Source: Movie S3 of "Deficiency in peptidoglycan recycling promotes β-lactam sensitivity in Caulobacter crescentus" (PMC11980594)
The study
The authors delete or overexpress genes linked to the recycling of cell wall (peptidoglycan) fragments, including sdpA (a soluble lytic transglycosylase, which cuts peptidoglycan) and ampG (a permease), and examine growth, shape and response to antibiotics.

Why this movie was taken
It is one of six time-lapse movies in which the wild-type strain CB15N and a ∆sdpA mutant are each filmed with ampicillin, cephalexin or mecillinam. This one shows CB15N, with sdpA intact, on cephalexin at 5 µg/ml, a β-lactam that inhibits the cell wall enzyme PBP3. Cells were grown for 2 h in PYE medium, then placed on a PYE agarose pad containing the drug and imaged at 30°C for up to 12 h. It is a single grey transmitted-light view, apparently DIC, with no fluorescent marker. No clock is visible in the first and last frames and the frame interval is not given. The matching figure has a 2 µm scale bar; whether the pale line at lower right is a scale bar is unsure.

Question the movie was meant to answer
How do the growth, shape, division and survival of wild-type cells behave over time on cephalexin?

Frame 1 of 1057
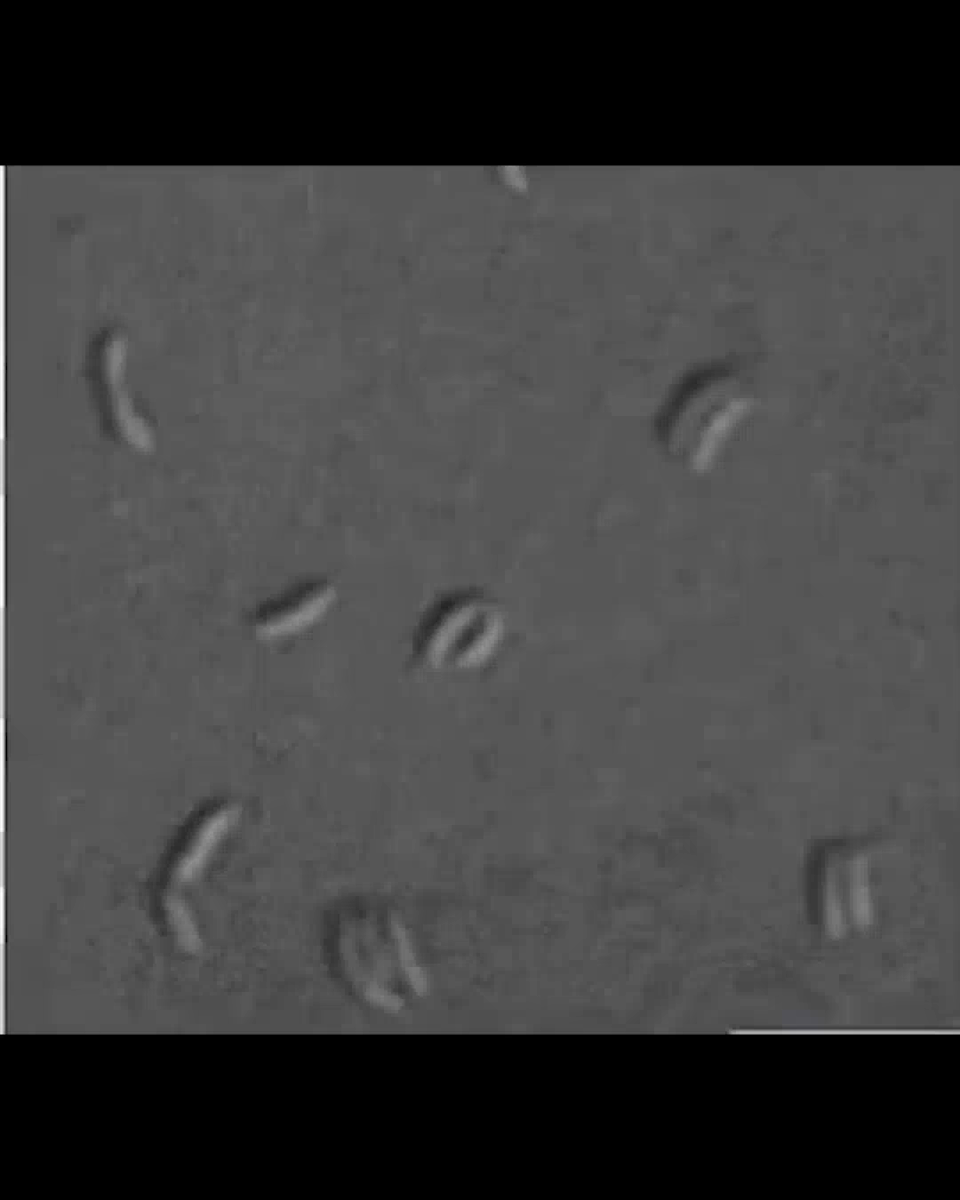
These are *Caulobacter crescentus* cells, curved rods whose peptidoglycan wall holds their shape against turgor. Normally a cell lengthens, then an FtsZ ring recruits PBP3, which crosslinks new wall at the constriction until the cell splits into a stalked and a swarmer daughter. Lytic enzymes such as SdpA, intact in this strain, cut old strands to make room for new ones; the released fragments can be imported through AmpG and recycled into precursors. Cephalexin blocks PBP3 and so should stop division while side-wall growth continues. The movie tests how far cells can grow that way, whether their envelope holds, and whether any eventually divide again.

At the start the cells still have the shape of a normally cycling population. They are short, mostly single or lying in small side-by-side groups, and several show the gentle curve that the crescentin filament is known to impose. The longest cell, at the lower left, is kinked and appears narrowed partway along, so it was probably late in division, or is two daughters just separating, when it met the drug. No cell is filamentous, bulging or visibly lysed, so any effect of cephalexin has yet to show in cell shape. Stalks cannot be resolved.

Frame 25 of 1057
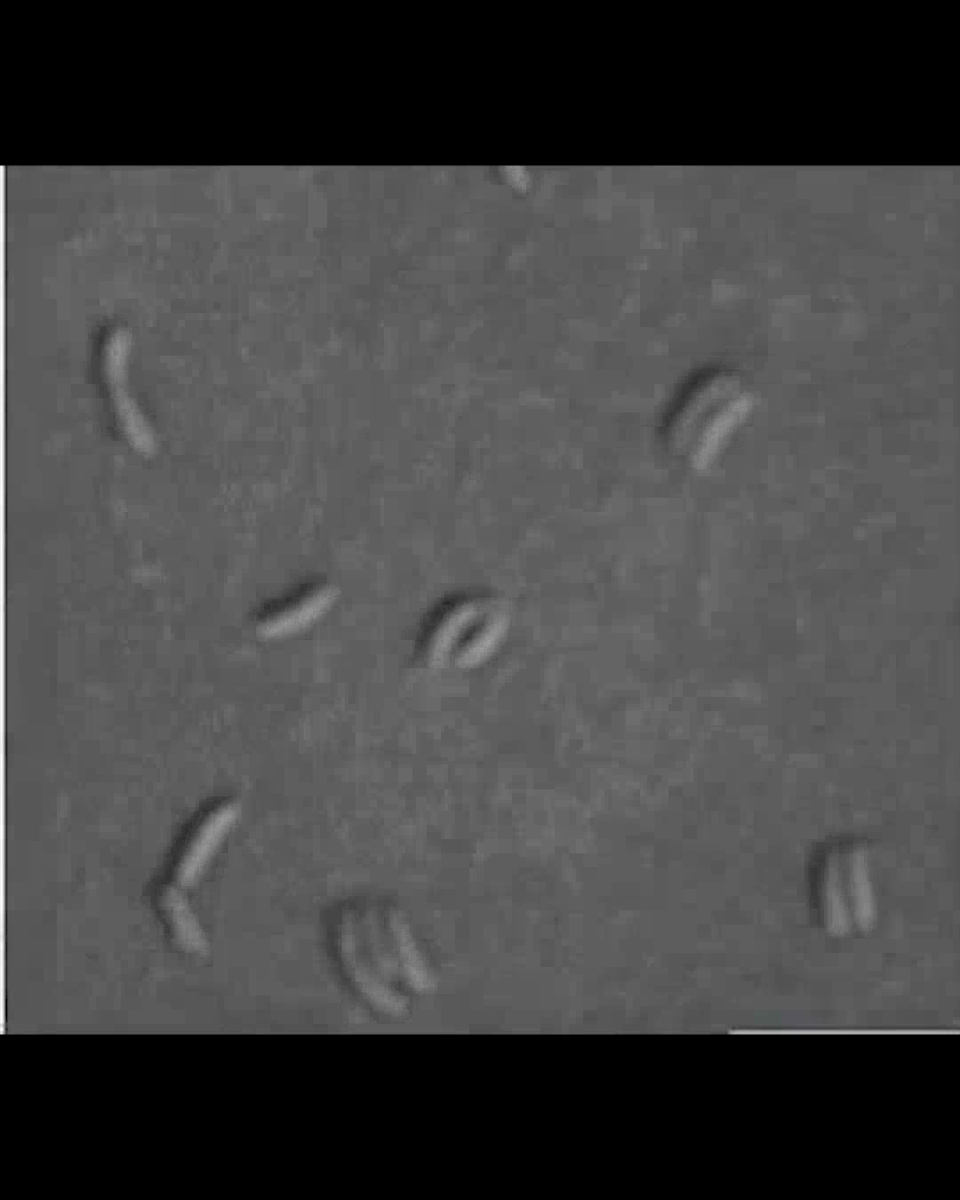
The cells are probably still extending their side walls, but only slightly so far. The small single cell and the neighbouring pair look a few percent longer at most, close to what this image can resolve. If the movie spans the full 12 h, this interval is roughly a quarter of an hour, a small part of a normal *Caulobacter* cell cycle, so even drug-free cells would have lengthened little. No cell bulges or lyses, and widths hold, so the envelope is still bearing turgor.

The clearest change is in the kinked cell at the lower left, where the junction between the two halves is sharper and the lower half has swung slightly outward. Its daughters are probably finishing separation. That need not contradict PBP3 inhibition: the septum may have been largely built before the drug took hold, leaving mainly the cutting of the last shared peptidoglycan. Slightly better focus could also sharpen the junction. No other cell clearly divides.

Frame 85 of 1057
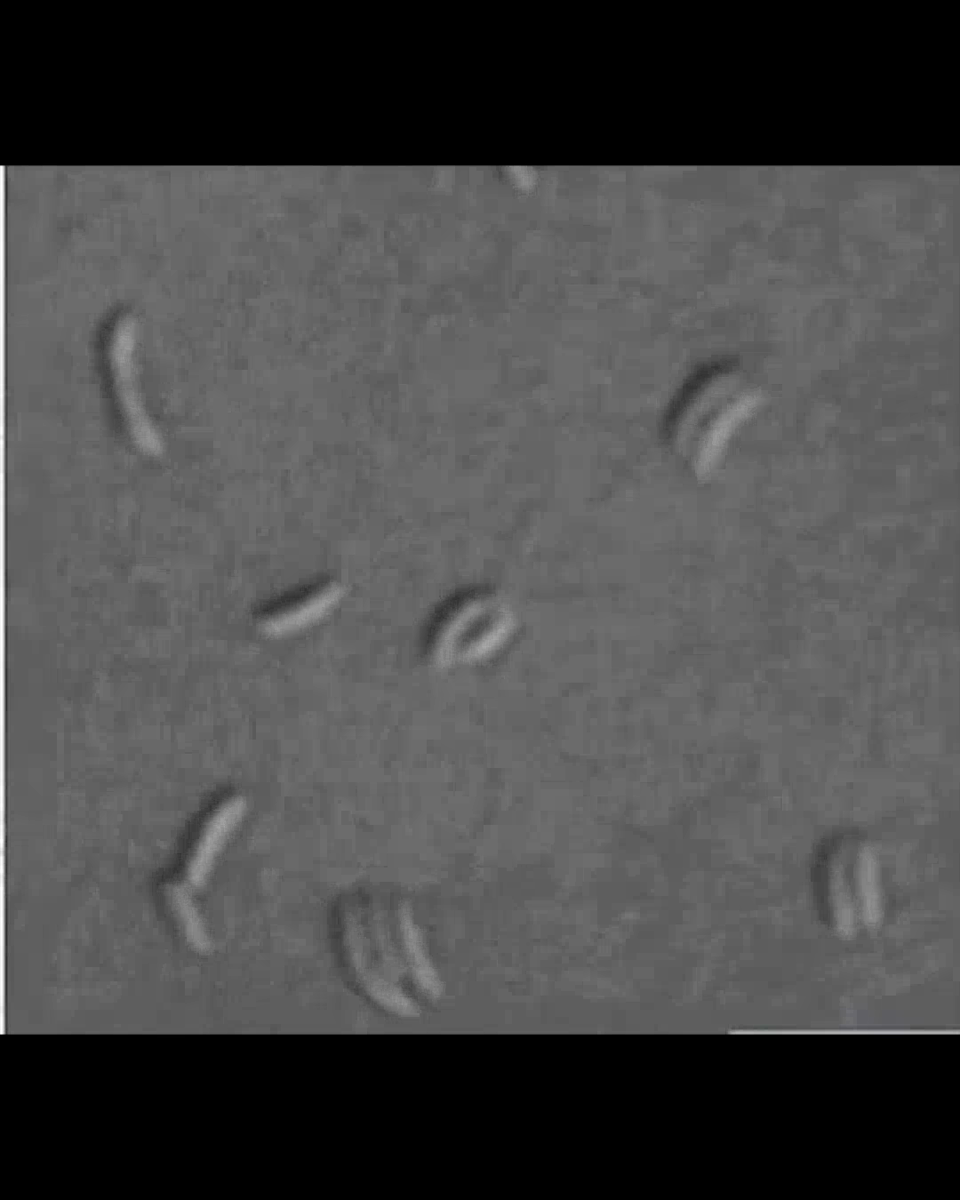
The cells are still inserting side wall, and that growth now exceeds measurement noise. The upper-left cell and the exposed cell of the upper-right pair have gained very roughly 15% in length, the central single cell and the lower-right pair only about half that. Their widths hold, so elongation, in other work driven by the MreB–PBP2 machinery, is evidently running and remains matched to wall cutting by lytic enzymes. The extension is gradual. If the movie spans 12 h, this interval is about 40 minutes, and untreated cells in PYE would probably have grown more, but the frame rate is uncertain.

The upper-left cell has lengthened without pinching: its slight midcell waist is no deeper, perhaps smoother, as expected if PBP3 inhibition stalls constriction, though focus could contribute. The lower-left halves, by contrast, now meet with offset ends, supporting the earlier idea of a nearly finished division resolving. No other cell clearly divides, and none lyses.

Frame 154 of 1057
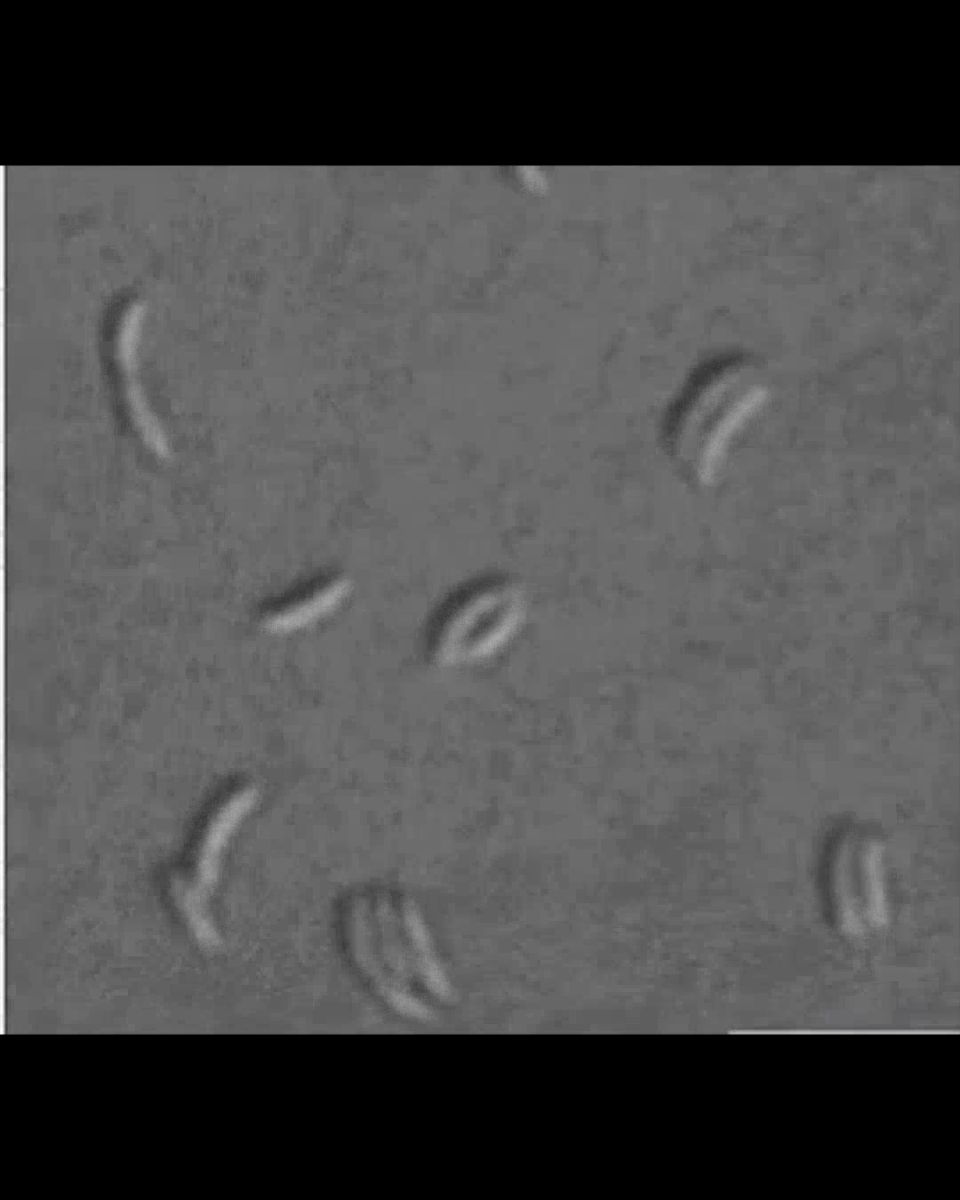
The cells keep elongating while division lags: side-wall synthesis still adds length, and turgor is still held without bulging or lysis. The upper-left cell and the exposed upper-right cell each gain about 15%, the central pair somewhat less, and the central single cell roughly 10%. That cell had barely lengthened earlier, so it is only now picking up speed. The unevenness probably reflects cell-cycle stage, since a short cell may be newborn and grow slowly before reaching its full elongation rate.

At the lower left, the upper cell's growing end has slid past its sibling's pole, so the two now overlap in a Y. A shared septum would not allow that, so this strengthens the case that they have separated, with elongation pushing their new poles past each other.

The upper-left cell still shows a shallow midcell waist, which weakens my earlier suggestion that it was smoothing out. A started constriction has probably stalled or is narrowing very slowly with PBP3 inhibited; focus limits how finely that can be judged. No cell newly divides.

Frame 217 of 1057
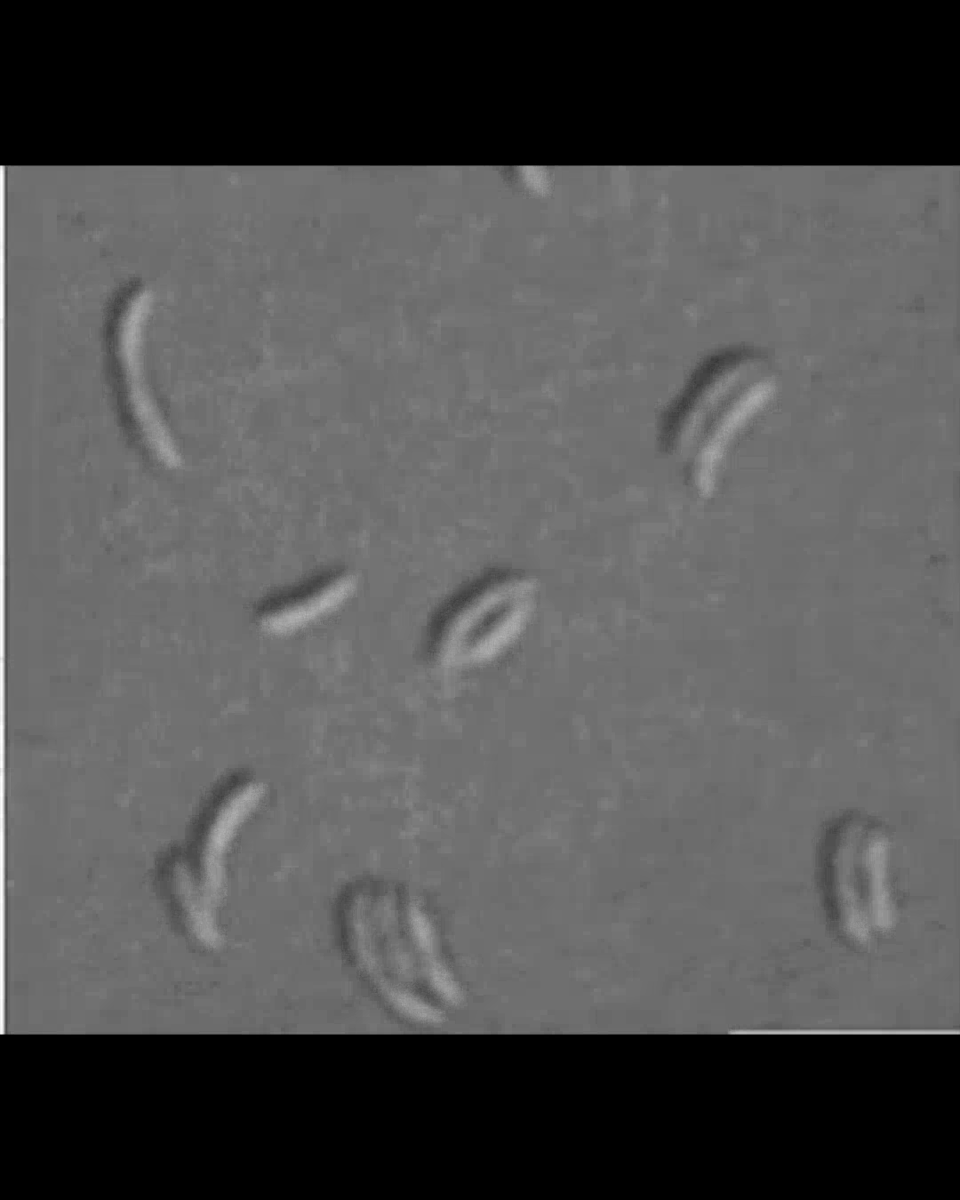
Side-wall growth continues with no new division, so length is accumulating in cells that should by now be splitting or nearing it. The upper-left cell, the exposed cell of the upper-right pair and the central pair each gain very roughly 15%, and the central single cell somewhat less, in small steady steps. Widths hold and no cell bulges or lyses. Wall insertion and cutting therefore still appear balanced, as expected if cephalexin mainly spares the elongation machinery.

The upper-left cell keeps at most a shallow waist despite its added length, which favours a stalled constriction over slow closure.

At the lower left, the siblings slide further alongside each other, and the lower cell's inner pole now stands clear beside the upper cell. That is now convincing evidence of two separate cells elongating past one another.

A faint projection at the lower pole of the central pair recurs through the interval. It may be a stalk, which *Caulobacter* builds at one pole, but the contrast is too weak to be sure.

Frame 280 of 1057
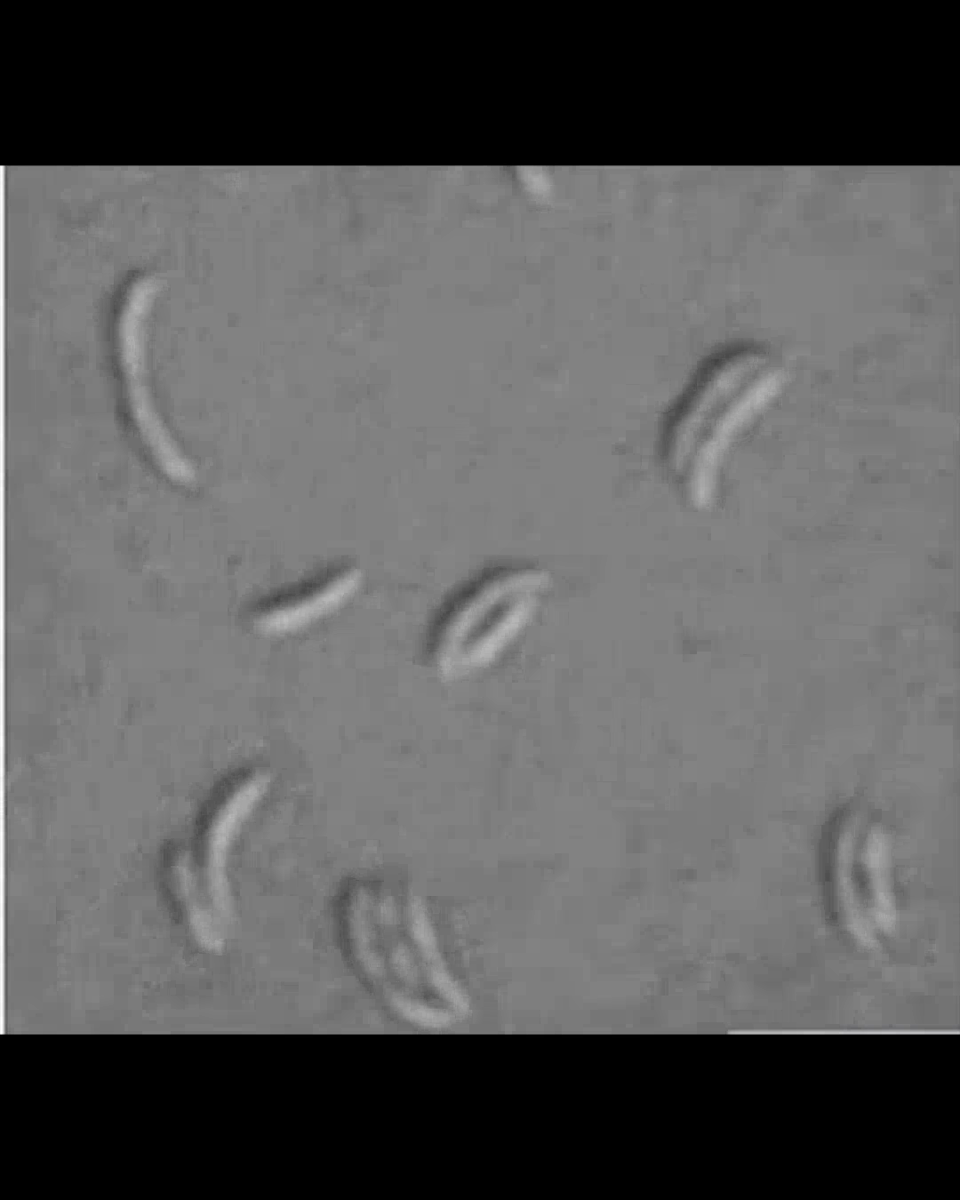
The cells go on inserting side wall without splitting, so filamentation is building gradually. The upper-left cell, the exposed upper-right cell and both members of the central pair gain very roughly 10–15%, and the central single cell now keeps pace, consistent with my guess that it began as a young cell. Widths hold and none lyses.

Compounding my earlier estimates, the upper-left cell is about 1.6–1.7 times its starting length. It had a waist at the outset yet still has not divided, and that waist is barely visible. This points to blocked constriction rather than simply too little growth. If the movie spans 12 h, about 3 h have passed, so elongation is also slower than in healthy PYE cultures; the drug, the pad or a wrong time scale could explain that.

The lower-right pair now bows apart at midlength, probably as curved neighbours lengthen while their ends stay in contact. The faint projection on the central pair has gone, which weakens the stalk reading.

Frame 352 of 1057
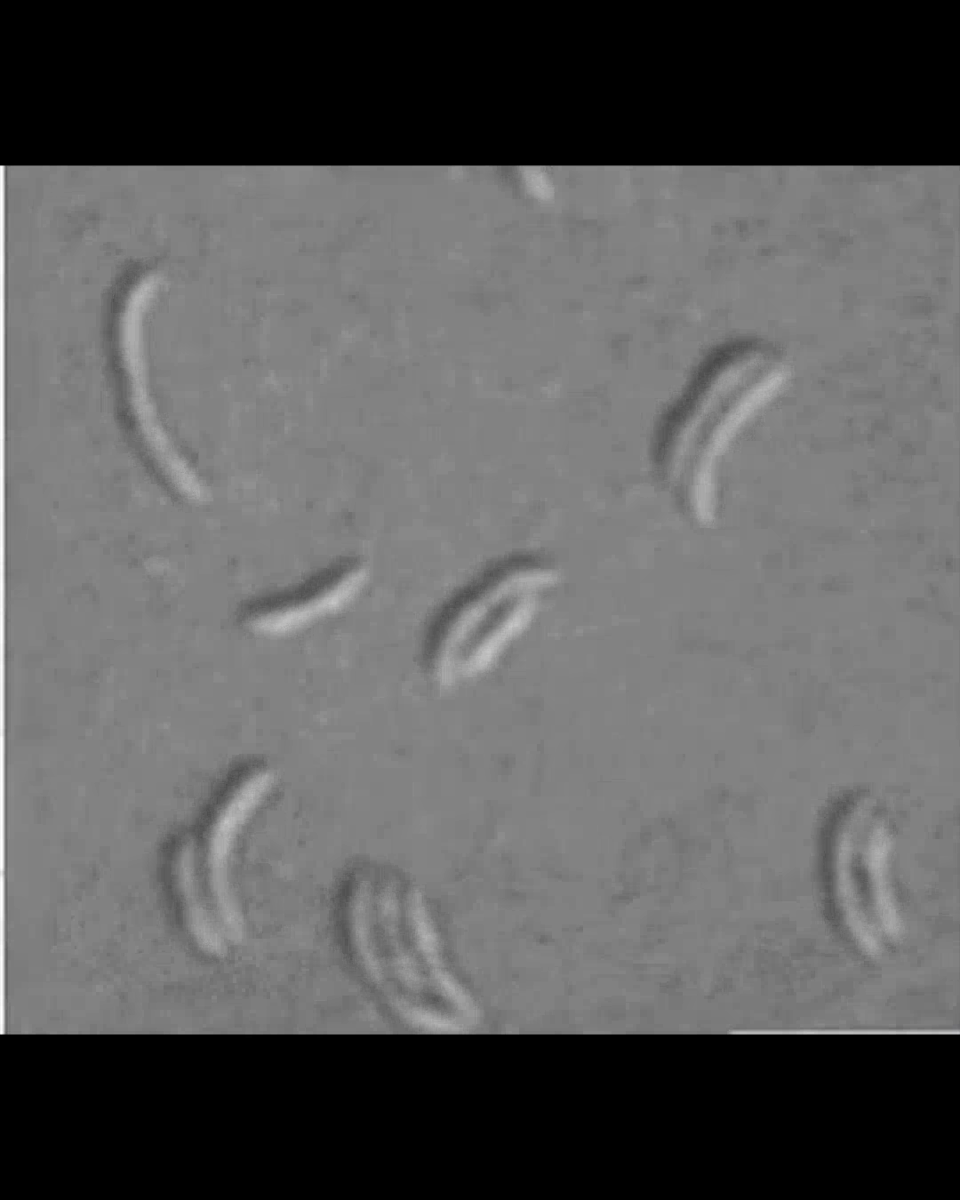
The cells continue to elongate without separating, so growth and division are drifting further apart. The upper-left cell and the exposed upper-right cell each gain nearly 20%, and the central single cell about 10%, gradually and without widening. The upper-left cell has now doubled its starting length, enough wall for two cells, yet it remains one smooth arc.

The central single cell has developed a shallow dent along its upper side near midcell, and the covered cell of the upper-right pair shows a similar outer notch. These may be early constrictions: in other work, FtsZ can assemble and narrowing can begin when PBP3 is inhibited, though it rarely finishes. In the central cell, increasing body curvature could explain the dent equally well, and neither indentation cuts through.

The lower-left siblings now lie almost flank to flank over their lower halves, as independent elongation would produce. No cell bulges or lyses.

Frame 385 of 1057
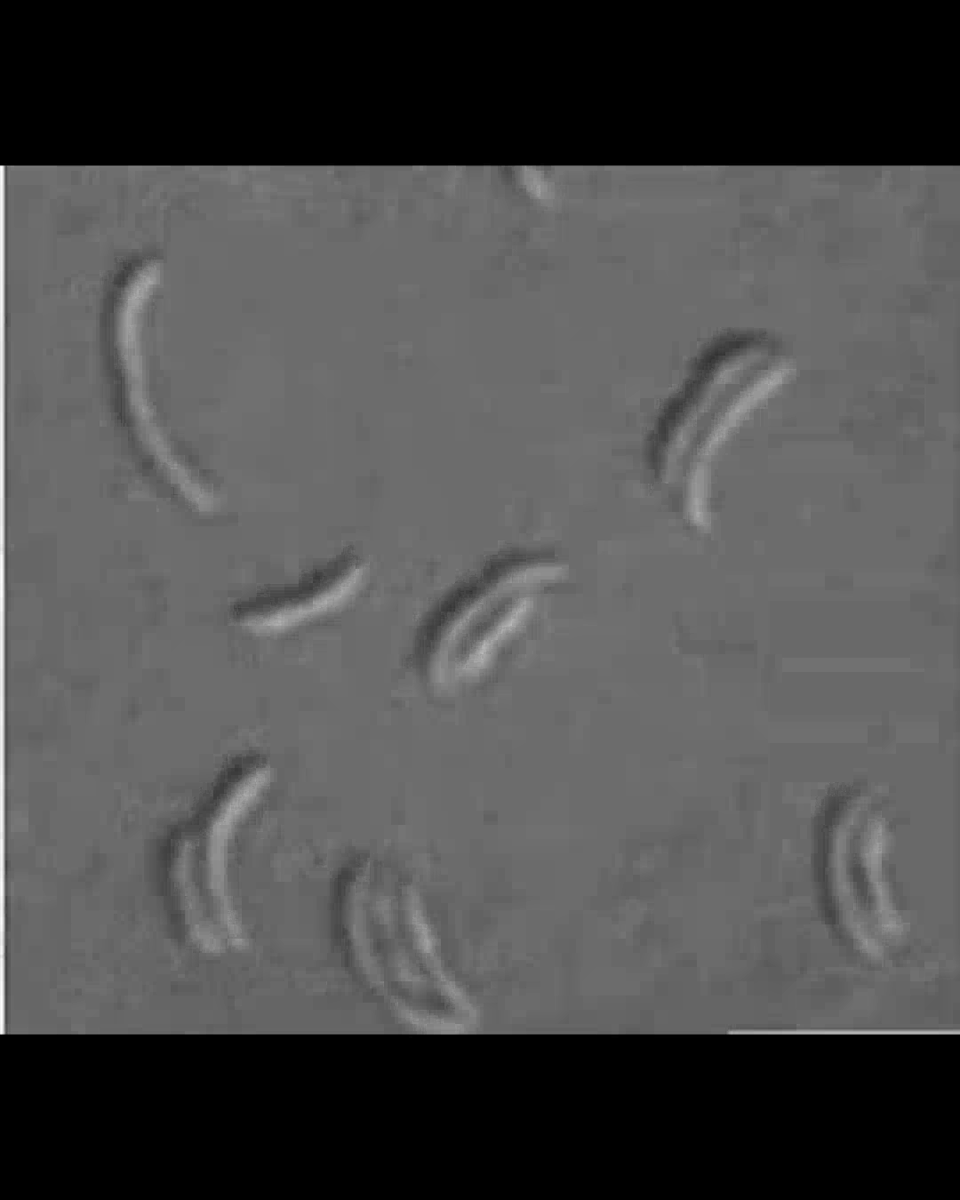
The cells are still adding side wall without dividing, through a short interval that would be roughly 20 minutes if the movie spans 12 h. The upper-left cell, the exposed upper-right cell and the outer member of the central pair lengthen by perhaps 5–10%, the central single cell by about 5%. In the central pair, the outer cell now reaches clearly beyond its partner at one end, probably because the two are elongating unequally or sliding along each other.

The central single cell's dent has not deepened; the cell now reads as a smoother arc, which favours body curvature over the constriction I suggested. The covered upper-right cell keeps its outer notch without cutting further in, so a stalled constriction remains possible there. Cells look slightly thinner, but focus and background brightness shift too, so true narrowing is doubtful. No cell bulges or lyses, so the wall still bears turgor.

